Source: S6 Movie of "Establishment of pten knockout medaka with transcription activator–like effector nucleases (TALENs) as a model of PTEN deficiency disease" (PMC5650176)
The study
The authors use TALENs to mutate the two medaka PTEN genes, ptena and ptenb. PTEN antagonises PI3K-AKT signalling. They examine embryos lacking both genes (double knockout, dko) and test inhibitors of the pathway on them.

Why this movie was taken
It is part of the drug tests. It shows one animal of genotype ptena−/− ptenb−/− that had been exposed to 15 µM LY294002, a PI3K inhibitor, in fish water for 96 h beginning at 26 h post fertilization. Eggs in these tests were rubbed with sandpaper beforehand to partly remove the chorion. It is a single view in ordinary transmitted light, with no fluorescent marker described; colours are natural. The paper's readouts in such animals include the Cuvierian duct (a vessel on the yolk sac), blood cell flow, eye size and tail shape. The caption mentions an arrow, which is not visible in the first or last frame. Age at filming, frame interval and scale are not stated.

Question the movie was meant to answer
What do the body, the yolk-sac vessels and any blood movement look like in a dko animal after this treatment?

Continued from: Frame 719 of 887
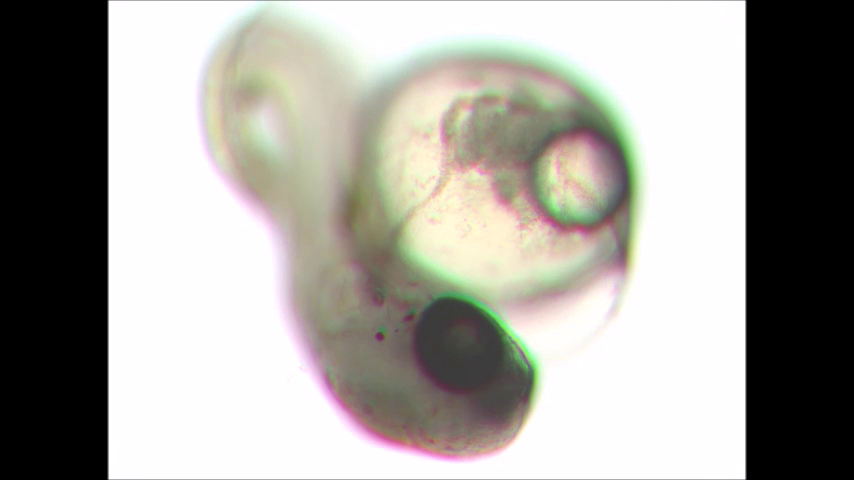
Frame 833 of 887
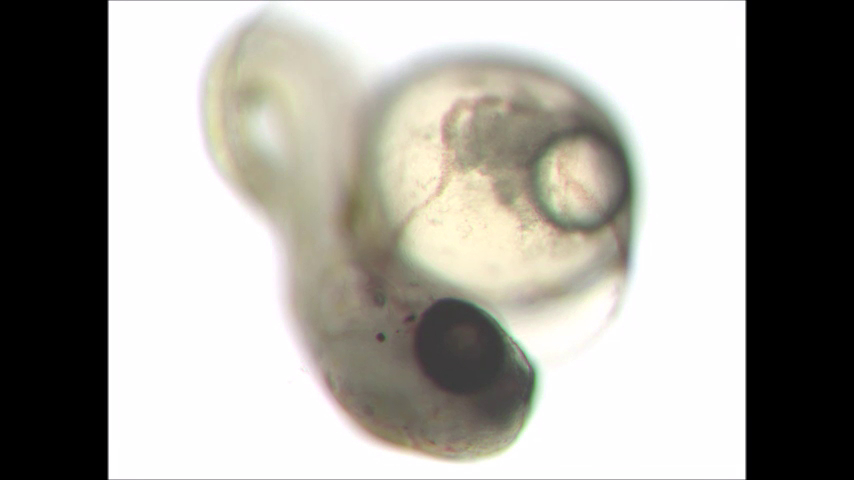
The embryo continues to move blood at a crawl. Grains in the narrow channel advance by about two to four hundredths of an eye diameter toward the arc, and those in the arc itself creep onward, while the dark patch's edge and the yolk specks stay fixed. The vessel over the oil droplet also keeps carrying its contents toward the clear bulge. Whenever the colour fringes weaken, red cells still tint these vessels, while the patch returns to grey-brown and still looks more like pigment cells or altered yolk than pooled blood.

The trunk and curled tail hold their bend, and small shifts move the head, yolk and tail together. Medaka embryos with working neuromuscular circuits normally twitch at times. The lack of any visible twitch so far could reflect poor development, drug effects or anaesthesia.

Blood is therefore moving after LY294002, though flow this slow would deliver little oxygen. Weak pumping or resistance in the narrow channel could each explain it; this interval does not separate them.

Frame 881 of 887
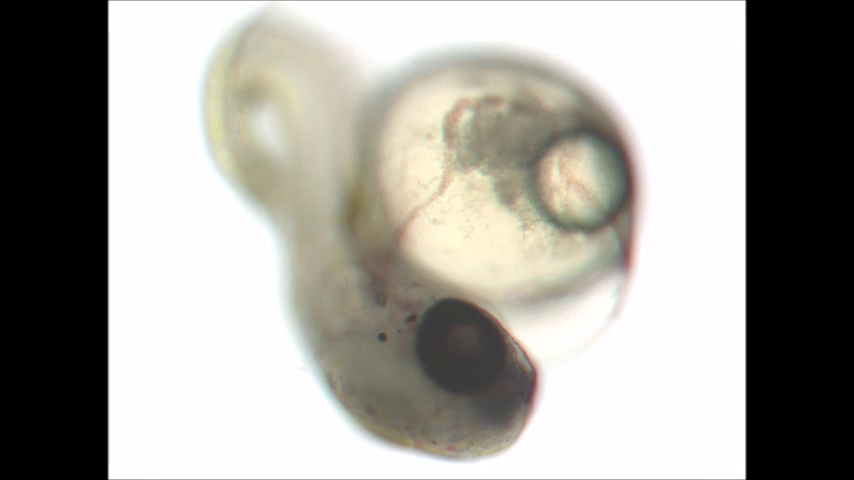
The embryo ends the movie with blood still creeping from the head end of the narrow channel toward the arc, about two hundredths of an eye diameter in this last interval. Followed over the whole movie, patches of red cells travel roughly a quarter of an eye diameter, or two to three widths of the channel, always in the same direction. Fixed specks beside the channel do not drift, so the blood is neither stalled nor racing past between views.

The animal shifts very slightly as a whole, and the curled tail keeps its bend, so no muscle contraction is seen. The stronger tint of the channel and forked vessels in the last frame coincides with reversed colour fringes and does not show fresh filling.

This LY294002-treated double knockout therefore has a formed eye, a curled tail and yolk vessels that carry blood very slowly. The blurred yolk-side margin of the clear bulge is the likeliest place for its heart, but no chamber can be outlined.

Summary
Blood in a medaka embryo is pumped through the body, and yolk-surface veins return it to the heart. PTEN normally restrains PI3K-AKT signalling by removing PIP3. This double knockout lacks that brake, and LY294002 should reduce PIP3 production.

Frame interval is unknown, so times are frame numbers. A new picture arrives only about every eight frames, and its colours appear to be recorded at different moments, so any jolt produces colour fringes. At frame 1 the embryo has a pigmented eye with a lens, a large yolk with one oil droplet, a curled tail and a narrow blood-tinted yolk channel leading to a wider arc. Forked vessels cross the droplet. This layout persists to frame 881, without bleeding or drainage. Head, yolk and tail shift together, most strongly around frames 483 to 509, so the whole animal is displaced and no twitch is seen.

Inside the vessels, however, red-cell grains creep steadily. In the channel they move away from the head toward the arc, slowly before frame 169 and faster from about 281 to 467, by roughly one to five hundredths of an eye diameter per 100 frames. Over the whole movie they travel about a quarter of an eye diameter.

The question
The movie answers most of it. The body has a formed eye and a curled, blurred tail. The narrow channel is probably a Cuvierian duct or a related yolk vein, because its blood flows from behind the head out over the yolk, as expected of medaka yolk veins linking the embryo's veins to the heart (PMC6603046). Blood does move: grains drift in the channel, the arc and a vessel over the oil droplet, while yolk specks and the dark patch's edge beside them stay fixed. The flow is very slow.

In the paper's film of one untreated double knockout, the local movement is mostly around the heart and in a small speckled area of yolk, with no broad duct of moving blood. Films of one animal given LY294002 for 48 h from 30 hpf and one given rapamycin do show such ducts. This treated animal therefore fits partial restoration of yolk circulation, but with single animals filmed in different views it is not proof. Eye size and vessel width cannot be called rescued without a scale and matched controls.

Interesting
1. The blood creeps even though the vessels are open and filled. A weak or poorly filled heart, or high resistance in the narrow channel, could each cause it. Confidence that blood moves is high; the cause is open. High-speed imaging of a red-cell reporter together with a heart-muscle reporter, over several doses and start times, would separate them.

2. The margin between yolk and clear bulge changes from exposure to exposure beyond what the jolts predict, as around frames 619 to 635, and marks on the line running to it from the droplet creep the same way as the droplet vessel's blood. A beating heart stretched along the yolk, inside an enlarged pericardial cavity, is likely. Confidence is moderate, because the margin is blurred. Side-view imaging with a heart reporter in treated and untreated mutants would test it.

3. A ragged grey-brown patch beside the tinted arc keeps its outline, and its edge stays fixed while the neighbouring blood creeps past. Pigment cells or altered yolk seem likelier than pooled blood, with moderate confidence. Haemoglobin staining and pigment-cell markers would identify it, and comparing genotypes and doses would show whether PI3K signalling affects pigment-cell placement.

